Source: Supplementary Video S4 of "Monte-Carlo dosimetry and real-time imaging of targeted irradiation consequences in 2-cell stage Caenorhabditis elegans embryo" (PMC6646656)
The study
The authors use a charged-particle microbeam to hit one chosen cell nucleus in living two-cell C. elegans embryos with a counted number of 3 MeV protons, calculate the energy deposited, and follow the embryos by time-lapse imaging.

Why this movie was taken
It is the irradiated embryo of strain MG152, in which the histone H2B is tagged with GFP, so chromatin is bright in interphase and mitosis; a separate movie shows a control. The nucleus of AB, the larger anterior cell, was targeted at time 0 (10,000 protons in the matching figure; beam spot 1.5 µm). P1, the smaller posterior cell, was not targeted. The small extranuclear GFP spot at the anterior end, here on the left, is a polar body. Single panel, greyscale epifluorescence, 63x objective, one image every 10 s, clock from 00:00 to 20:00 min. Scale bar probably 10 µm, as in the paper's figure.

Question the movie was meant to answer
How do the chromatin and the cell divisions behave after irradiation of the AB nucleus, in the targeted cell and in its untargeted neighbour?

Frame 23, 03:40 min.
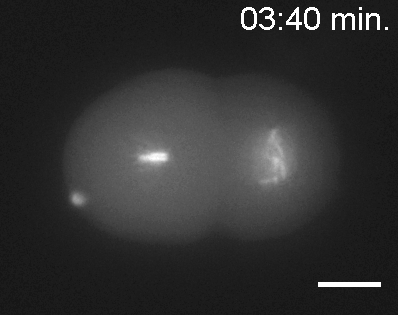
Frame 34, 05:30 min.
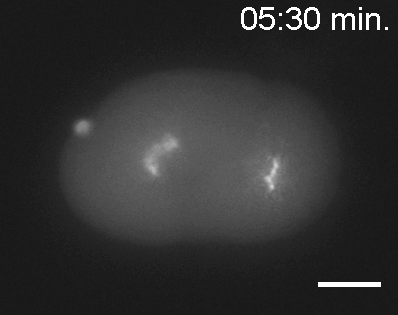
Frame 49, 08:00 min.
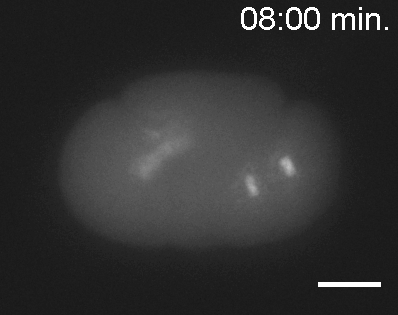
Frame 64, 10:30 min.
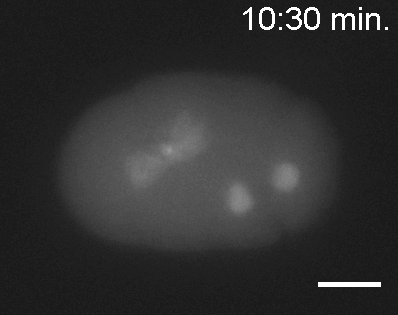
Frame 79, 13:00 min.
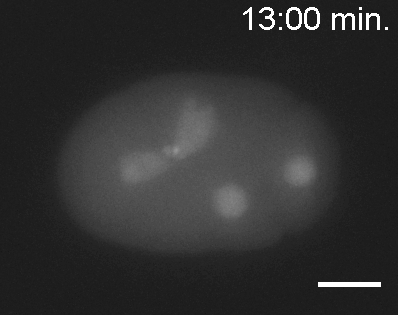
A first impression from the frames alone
AB uncouples its mitotic exit programmes: the furrow is on time, nuclear reassembly is late. Seen: AB starts anaphase at about 03:50 and its furrow is visible by 06:40, almost 3 min later. P1 starts at about 06:20 and its notch appears by 09:20, the same interval. AB's rounded, swollen lobes, however, appear only from about 08:50, 5 min after anaphase, whereas P1's bars round up 2.5-3 min after theirs. The internal clock within one embryo therefore shows normal furrow timing with roughly twofold slower nuclear re-formation. Established: in other animal cells, Aurora B at the spindle midzone can hold back decondensation and envelope sealing on chromatin that has not moved away. Inference: the tethered AB chromatin stays in that zone, so nuclear exit is delayed locally while the cortex proceeds. Alternative: AB chromatin is dim and partly out of focus after 06:50, so its lobes may have formed earlier than they became visible.

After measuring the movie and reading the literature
Irradiated worm cell's nuclei swell slightly late
In one proton-hit worm embryo, chromatin stretched between two daughter cells took on a swollen nuclear shape about one to two minutes late, but whether the nucleus itself was rebuilt late is unresolved, because import-type markers in two sister movies disagree.

The first reader proposed that in irradiated AB the furrow keeps time while the nucleus is rebuilt about twofold late, with midzone Aurora B holding the tethered chromatin back. The needed tests, envelope or import together with H2B in one strongly bridged embryo and AIR-2 perturbation, cannot be run on these movies. The furrow test came out against the claim.

Anaphase times are right: AB 03:50, P1 06:20. AB chromatin opens as a V, becomes an arc, then a bar with two diffuse lobes. Its measured lobe half-rises in thickness 4.83 min after anaphase at three thresholds, against 3.5-3.8 min in its own P1 daughters and 3.0-3.2 min in control AB daughters. The late swelling, 1.0-1.8 min or 1.3-1.6 times, is seen in 1 of 1 irradiated H2B embryos; it is not twofold. Part of it may be geometry or focus, because the curve stalls while the chromatin straightens and dims.

Furrows: AB kinks at 1.3 min and has a notch by 2.7-3 min; P1's appears at 2.8-3.0. Control intervals are 0.5-0.7 and 1.7-1.8 min. Normal timing is not shown.

Two other irradiated embryos carry markers that return to nuclei, and they split 1 to 1. PCN-1, which the authors treat as nuclear when the membrane is complete, returns to AB daughters at frames 32-33 in both irradiated and control embryos. That is the first reader's refuting condition in spirit, but in an embryo whose chromatin separated further. HUS-1 goes the other way: irradiated AB daughters follow P1's (frames 43 and 47 versus 42 and 37), while in the control they lead (28 and 31 versus 49 and 48). This speaks against my preferred reading. Its signal is low, its AB furrow is also late, and its clock disagrees with Fig. 4, so it may show slow mitosis rather than uncoupling.

Late decondensation need not mean a late envelope: in C. elegans with blocked replication, bridges form and decondensation lags while nuclei can import normally. Whether that applies here is inference.

The paper reports poorly condensed AB chromosomes, bridges, halted polar-body movement and late next divisions, but no reassembly timing in what I read; the images of S1-S4 could not be opened. What is left as new is a modest delay in one cell. Late swelling is probable; uncoupling is not established; Aurora B is untested.

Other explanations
1. Real local delay of nuclear re-formation, the first reader's reading; midzone Aurora B is only one possible cause (about 22% for a real delay, about 8% for Aurora B). For: HUS-1 order is reversed in S2 although AB lost nuclear signal about 1.3 min before P1. Against: PCN-1 shows no delay; HUS-1 peaks only 1.9-2.6 times baseline in the irradiated P1 daughters, with uneven cytoplasm, and also marks damage foci; AB's furrow is itself later in S2 (about 04:30-04:40 versus about 03:30 by eye), so all of AB mitosis may be slow rather than uncoupled; the S2 clock and the Fig. 4 panels do not match (a check versus).
2. Slow decondensation inside a sealed, importing nucleus, as when replication fails (about 18%). For: C. elegans cdc-45 RNAi leaves chromatids condensed while nuclei grow and import normally; mcm-7 RNAi gives massive anaphase bridges and delayed decondensation (PMC4521082). Fits PCN-1. Against: AB chromatin looks loose, not persistently condensed; does not explain HUS-1.
3. Optical only: blur and polar-body overlap (about 15%). For: single focal plane; area per half finishes near twice a normal nucleus. Against: threshold-robust timing in the far lobe.
Embryo-to-embryo variation is a caution for all: P1's daughters half-rise 0-0.5 min earlier in main than in control.

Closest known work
Nearest, opened in passages: PMC4521082, C. elegans embryos in which blocked replication gives massive anaphase bridges and delayed decondensation, with a functional importing envelope under cdc-45 RNAi. Same: bridges with late decondensation. Differs: RNAi, no radiation, mainly meiosis II and first cycle. Left as new: only the timing of swelling, in 1 proton-hit AB cell.
PMC5820297, opened in passages: LEM-3 processes bridges at the midbody in C. elegans embryos, including after IR. Same: bridges crossing a furrow. Differs: no nuclear reassembly timing in the passages read.
Titles and openings only, not opened: PMC6706241 (Drosophila and human Aurora B-Cdk1 control of exit, the proposed mechanism, no damage bridges); PMC5814256 (lagging chromatin gains lamin but not pore complexes); PMC3480639, PMC10040841, PMC4855533 (Repo-Man, Aurora gradients, abscission).

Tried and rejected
Two-way split area of AB chromatin: rejected as main measure because it includes the bridge, the polar body from about frame 47, and an ROI cut on the upper-right lobe. Upper-right lobe thickness: not used, confounded by polar body and focus. First AB tracker wandered at frames 55-60; replaced by a lobe-centre method at three thresholds, same half-rise. Furrow mask contaminated by the attached polar body; larger opening still sees general flattening, so AB furrow onset is uncertain between 1.3 and 3 min. My first statement that HUS-1 gave only a weak hint was too mild: a common 4-sd onset rule makes AB later than P1 in both daughters, though signal is low and AB's half-rise is inflated by growing foci.

